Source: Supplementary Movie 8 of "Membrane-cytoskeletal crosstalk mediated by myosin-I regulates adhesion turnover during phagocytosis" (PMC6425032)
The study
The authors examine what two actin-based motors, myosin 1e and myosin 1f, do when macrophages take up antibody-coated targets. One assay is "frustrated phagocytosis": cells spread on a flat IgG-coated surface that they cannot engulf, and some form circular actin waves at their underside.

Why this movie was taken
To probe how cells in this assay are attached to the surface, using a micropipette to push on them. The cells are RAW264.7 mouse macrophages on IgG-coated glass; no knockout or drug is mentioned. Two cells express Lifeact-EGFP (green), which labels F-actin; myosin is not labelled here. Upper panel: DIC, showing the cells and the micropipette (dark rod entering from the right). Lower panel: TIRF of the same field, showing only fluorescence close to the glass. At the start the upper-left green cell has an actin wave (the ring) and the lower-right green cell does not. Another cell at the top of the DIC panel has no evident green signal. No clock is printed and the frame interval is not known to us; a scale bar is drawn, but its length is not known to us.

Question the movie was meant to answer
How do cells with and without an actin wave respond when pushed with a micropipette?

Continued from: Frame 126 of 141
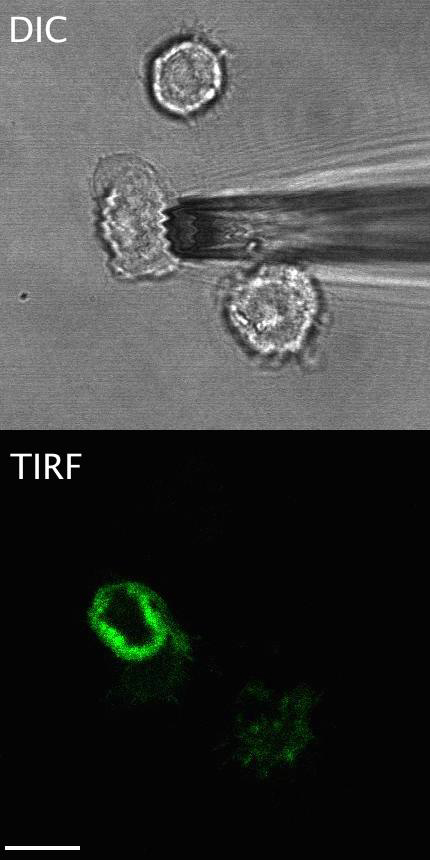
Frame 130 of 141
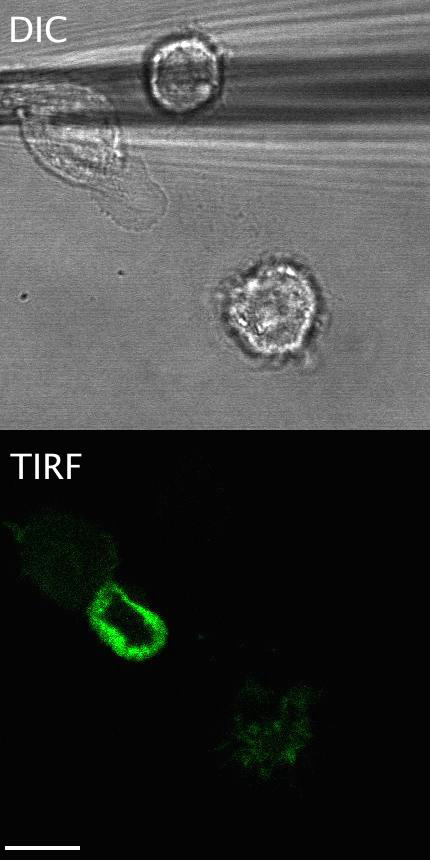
The wave-bearing macrophage remains tethered by its ring region while the pipette swings the body nearly half a turn around it. The tip drives past, and the shaft carries the body around to the other side of the ring, by about one and a half cell widths. The weak Lifeact footprint follows again, so contacts outside the ring slide or release under load.

This time the ring itself is strained. Its distal half keeps its position beneath the lamella's smooth edge, but the end nearest the body tapers toward it and one flank collapses inward. Tension through the narrowed neck probably stretches the actin network or peels part of that margin, though local disassembly could contribute. The ring stays continuous, so force deforms it before its main attachment fails.

The shaft crosses the edges of the wave-free and unlabelled cells without displacing either, probably passing above, so the wave-free cell's stillness is no sign of regained grip.

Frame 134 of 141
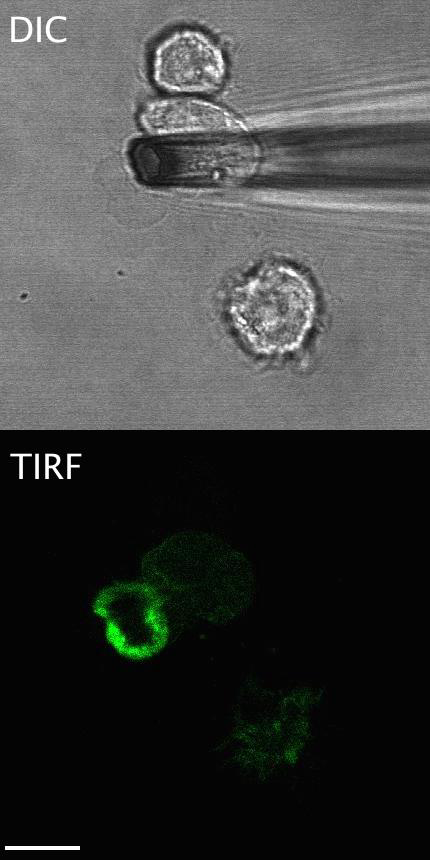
The ring region still anchors the wave-bearing macrophage as the pipette draws back and carries the body over it and out the other side, by more than a cell width in total. Tension in the neck could drive the first return toward the anchor. Beyond the ring, however, the body keeps nearly the same place relative to the tip, so it is probably stuck to or pinned under the rod. Its faint Lifeact footprint slides along too.

The ring's distal half and the overlying lamella edge stay put. As the pull changes direction, the tapered end broadens and the collapsed flank moves back toward the body, while a notch appears in the opposite flank. This quick shape recovery favours reversible strain over the actin disassembly I considered before, though the notch could be local peeling or actin loss.

The body presses into the unlabelled neighbour and nudges it slightly away. The wave-free cell is not displaced and forms no wave.

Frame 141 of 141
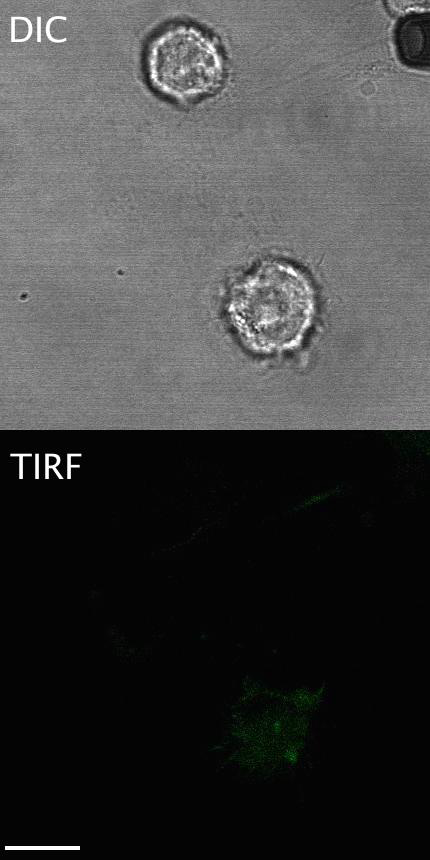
The wave-bearing macrophage is finally torn from its anchor: its ring breaks before the attachment beneath it lets go. As the pipette carries the body away, the ring opens on the flank that was notched, so that notch was probably an early tear rather than harmless strain. The part of the ring nearest the body stretches into a strand that trails it, while the distal arc stays in place on the glass. The actin network or its membrane links thus failed before the basal contacts under that arc.

The stranded arc then fades almost completely without sliding, and the lamella disappears. The wave-free cell's Lifeact and a small punctum on the glass beside the former ring persist, so general focus loss or bleaching cannot explain this; actin disassembly after separation, peeling or leakage of Lifeact could. The body leaves with the rod, trailing thin tethers.

The unlabelled cell is shoved aside by the departing body, by about a third of its width, and recovers only about half of that, so it too is not firmly anchored. Here the wave-free footprint slipped largely as a unit, whereas the ring held until it ruptured, consistent with stronger anchorage at the wave, though forces were unmatched and only one cell of each kind was tested.

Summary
These macrophages treat IgG-coated glass as a target too large to engulf. From other work, Fcγ-receptor signalling drives Arp2/3-dependent actin assembly, while receptor–IgG bonds and probably integrins hold the underside down. No clock is available, so times are frame numbers.

One cell kept a nearly stationary F-actin ring beneath a thin lamella; the other had only sparse basal actin. Pushing the wave-free cell (frames 10–33) indented its body and then drew back its near basal margin. Its body rounded out when released, but sweeps at 75–85 displaced body and footprint together. When the pipette lifted at 90, its basal signal fell to about a fifth; half had returned by 95, and it kept growing through 110.

The wave-bearing cell's ring stayed put under a first dent (77–79). During strong displacement (118–134), its body and weak outer footprint swung most of the way around the ring, which stretched and partly recovered. The ring then tore (134–136), its remaining arc faded by 141, and the pipette carried the body away.

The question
Under strong pushing, the wave-free cell slipped largely as a unit: its body deformed first, then its footprint moved with it (frames 75–85). The wave-bearing cell's body also moved, but its ring region stayed anchored, so the body pivoted around it (118–134) until the ring ruptured between 134 and 136. Both bodies were soft; what differed was basal anchorage, which was stronger and more local at the wave.

The movie answers the question partly. The contrast is clear for these two cells, but there is only one of each kind, forces were uncalibrated and differently applied, and adhesion molecules were unlabelled. Frames 106–110 do not test attachment.

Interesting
First, the ring hardly travelled through frame 125, although its texture changed. In other work on these cells, such rings expand and contract with a period near 166 s [PMC12111861]. Either this movie is too short to show that, or adhesions or the lamella's edge pin the ring while actin turns over. The stability is clear; turnover is uncertain. Photobleaching recovery of actin, with known timing and labelled adhesions, would test this.

Second, the ring tore while its distal arc remained on the glass, then that arc faded without sliding. Actin or membrane links may fail before basal contacts, and ring actin may need continued supply from the cell. I am fairly sure of the order, but unsure why the arc faded. Laser severing with membrane, integrin and actin labels would separate disassembly from leakage or peeling.

Third, the dragged wave-free cell began regaining basal signal within a few frames of release, formed scattered puncta and streaks by 106 and had a broader, spiky footprint by 141, suggesting re-adhesion without a wave. I am moderately confident: the ring stayed level during the early regrowth, but focus shifts also alter TIRF signal. Interference reflection imaging and repeated calibrated pushes, with integrin or Fcγ-receptor blockade, could test it.

